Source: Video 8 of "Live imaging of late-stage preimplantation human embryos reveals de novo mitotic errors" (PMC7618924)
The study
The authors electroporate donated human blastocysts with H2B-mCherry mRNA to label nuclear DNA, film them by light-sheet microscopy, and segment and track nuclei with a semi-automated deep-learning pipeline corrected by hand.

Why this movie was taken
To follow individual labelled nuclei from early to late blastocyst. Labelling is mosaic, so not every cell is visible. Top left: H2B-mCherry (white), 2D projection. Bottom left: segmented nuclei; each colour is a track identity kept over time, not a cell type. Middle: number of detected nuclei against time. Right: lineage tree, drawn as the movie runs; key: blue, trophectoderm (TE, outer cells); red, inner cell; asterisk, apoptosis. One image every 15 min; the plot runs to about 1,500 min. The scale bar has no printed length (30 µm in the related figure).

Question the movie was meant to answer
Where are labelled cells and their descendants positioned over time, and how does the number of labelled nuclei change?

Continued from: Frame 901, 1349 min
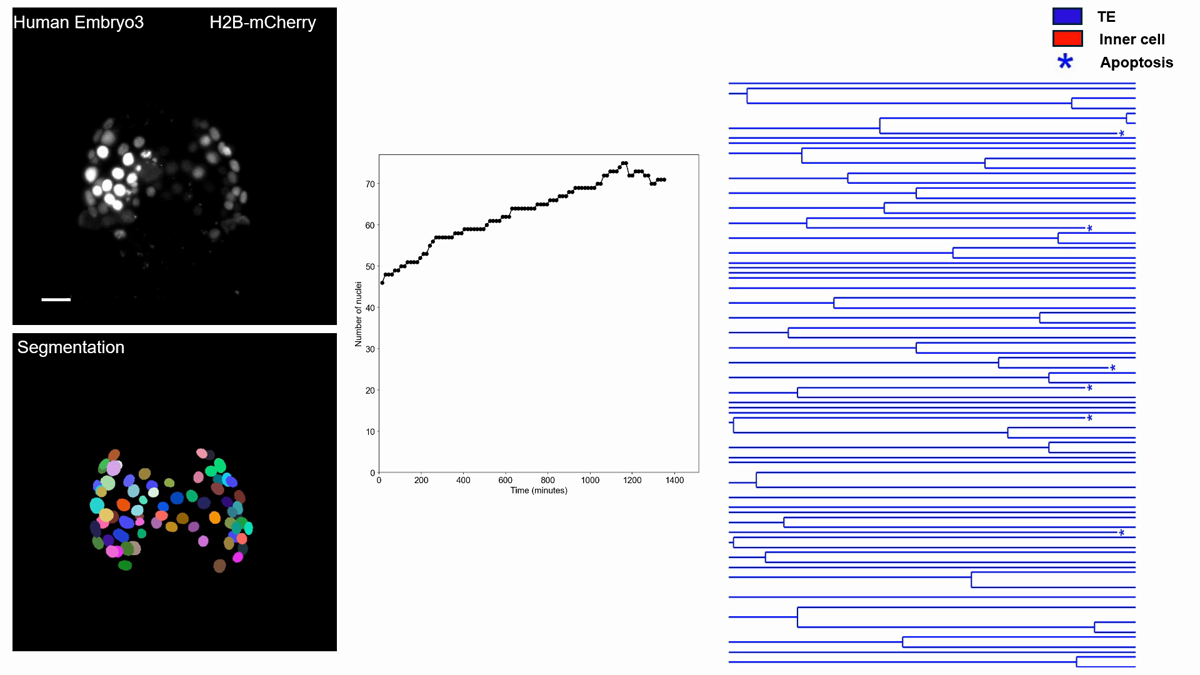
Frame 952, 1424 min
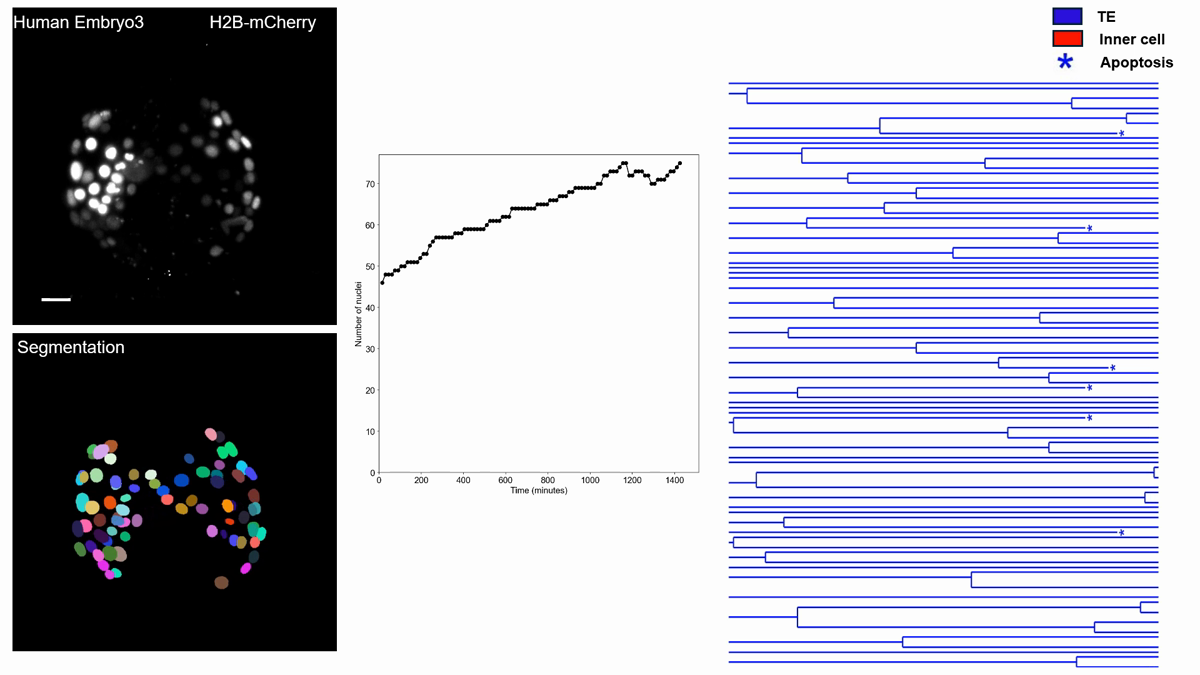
The blastocyst keeps refilling, so the resealed TE is probably holding while pumping rebuilds pressure. Labelled nuclei on opposite sides move steadily apart, upper rim nuclei rise and the lowest ones move down, leaving the outline nearly 20% wider and about 30% taller. This spread is more even than the earlier lopsided growth, but the embryo is still smaller than before its third collapse.

TE proliferation quickens, with the count climbing from 71 to 75 and regaining its earlier peak. Three new TE forks lie near 1365, 1380 and 1415 min, and the fourth step is not yet drawn. The first probably belongs to the lowest nucleus of the crowded group, which two new tracks replace. This is the nucleus that formed a compact bar at the third collapse, so it looked condensed about 75 min before dividing; an unusually slow mitosis, or squeezing by the collapse followed by an ordinary one, could explain that. In its lineage, sisters born near 240 min divide about 16 and 19 h later, so even sister cycles drift apart. No new apoptosis or inner cell is marked, so the collapse and recent losses have not stopped surviving TE cells from dividing.

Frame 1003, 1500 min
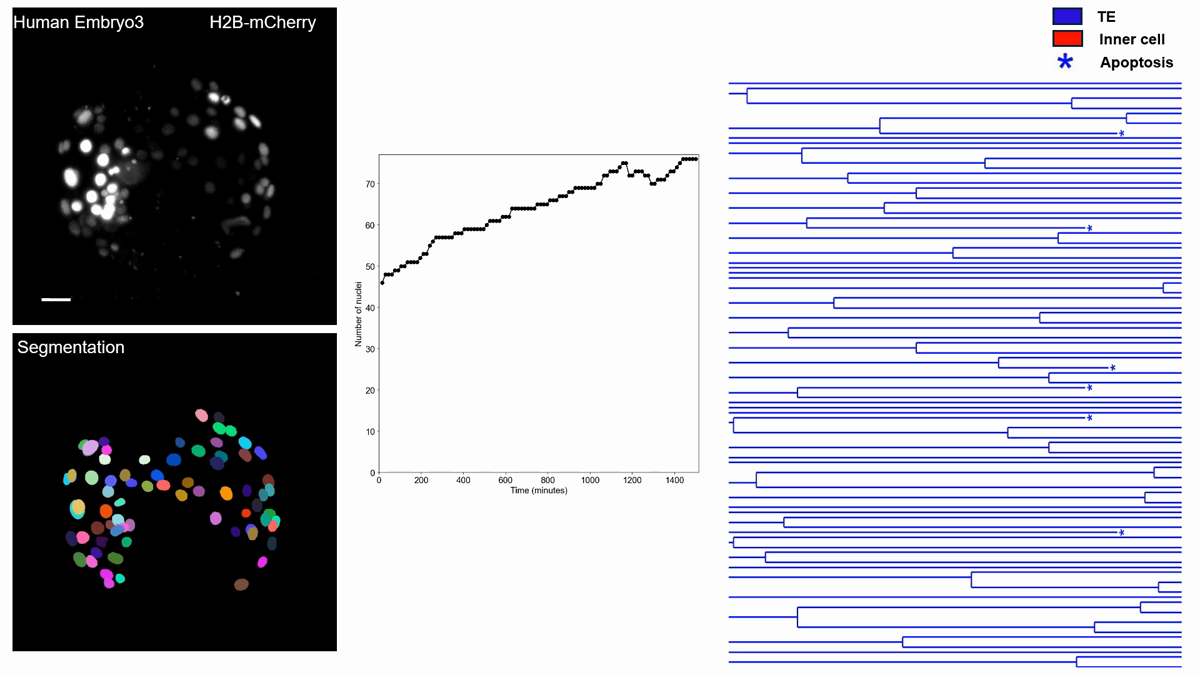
The blastocyst re-expands without another leak, so its TE seal is probably holding as pumping refills the cavity. Labelled nuclei on both sides move outward and the upper arc climbs, leaving the outline roughly 12% wider and 14% taller. It is now nearly as tall as before the third collapse but still about an eighth narrower. Widening is quickest around 1440–1455 min and slows afterwards. In the last step nuclei in the crowded group slide over one another in projection, which suggests a slight roll. The rim again advances past the elongated body.

Two TE forks, near 1425 and 1440 min, take the count to 76, where it holds. One mother had divided about 10 h earlier; the other had gone undivided for at least 24 h. Early on, two small nuclei replace one at the top of the crowded group, showing one of these divisions.

The tree now balances: 46 nuclei plus 36 divisions minus six marked deaths gives 76. Labelled TE has grown through three collapses, with no labelled inner cell.

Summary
The human blastocyst's trophectoderm (TE) is a sealed epithelium that pumps ions inward; water follows and inflates the cavity. H2B-mCherry marked 46 nuclei at the start, mostly in two opposite groups. TE divided asynchronously while the embryo expanded until 362 min, often unevenly in later phases; by 780 min a waist separated an upper bulge from the rest, suggesting partial herniation. Three abrupt collapses, at 375–393, about 798 and about 1291 min, came too fast for slowed pumping and probably reflect leaks through the TE seal with elastic recoil. Refilling followed each time, implying resealing; it was delayed by about 50 min after the second. The embryo also turned suddenly twice, near 405 min while slack and near 1184 min while expanded, probably inside its zona.

Labelled nuclei rose to 75 by about 1160 min, fell to 70 after six marked TE deaths between about 1185 and 1305 min, and recovered to 76 by about 1440 min. By 1500 min the embryo was largely expanded again, having outgrown its losses and survived repeated collapse.

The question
Partly answered. The count is clear: 46 at 15 min, 59 at 495, 68 at 900, 72 at 1260 and 76 at 1500, matching 36 divisions minus six marked deaths. Lineage fate is also clear as annotated: every branch at 1500 min is TE, so no labelled cell is recorded entering the inner cell population. Position is less certain. Many nuclei lie at the rim, but a 2D projection cannot distinguish deep nuclei from TE seen face-on, and collapse, roll and the turns near 405 and 1184 min moved nuclei without necessarily changing their layer. Mosaic labelling leaves the rest of the embryo, including any unlabelled inner cells, untested.

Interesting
First, collapse and refilling recur while TE keeps dividing. I am confident of the volume changes, less so of leakage. Of the study's two other tracked embryos, one also collapses sharply, near 945 and 1350 min, and the other shows no comparable drop, so collapse is neither unique to this embryo nor universal. In IVF time-lapse, a loss of more than half the volume was seen in 17% of transferred blastocysts (PMC6993169), and repeated collapse goes with aneuploidy (PMC11247853). A membrane marker, junction reporter and cavity tracer could locate breaches; unelectroporated and low-light controls would test handling or phototoxicity, and genotyping would test ploidy.

Second, all six marked deaths fall within about two hours, around the second turn and third collapse. Damaged cells could weaken the seal, or mechanical stress could kill cells. The timing is clear in the tree, the cause unknown, and the three simultaneous endings at the turn could include broken tracks. A live caspase reporter, with controlled deflation, could separate these.

Third, TE cycles vary widely: measured intervals between divisions run from about 10 to 22 h, while 18 of the 46 starting lineages never divide in 25 h. This could reflect regional proliferation, polar versus mural TE, or electroporation damage. Confidence is moderate because tracks are less secure after the turns. A cell-cycle reporter with 3D position relative to the inner cell mass would test it.

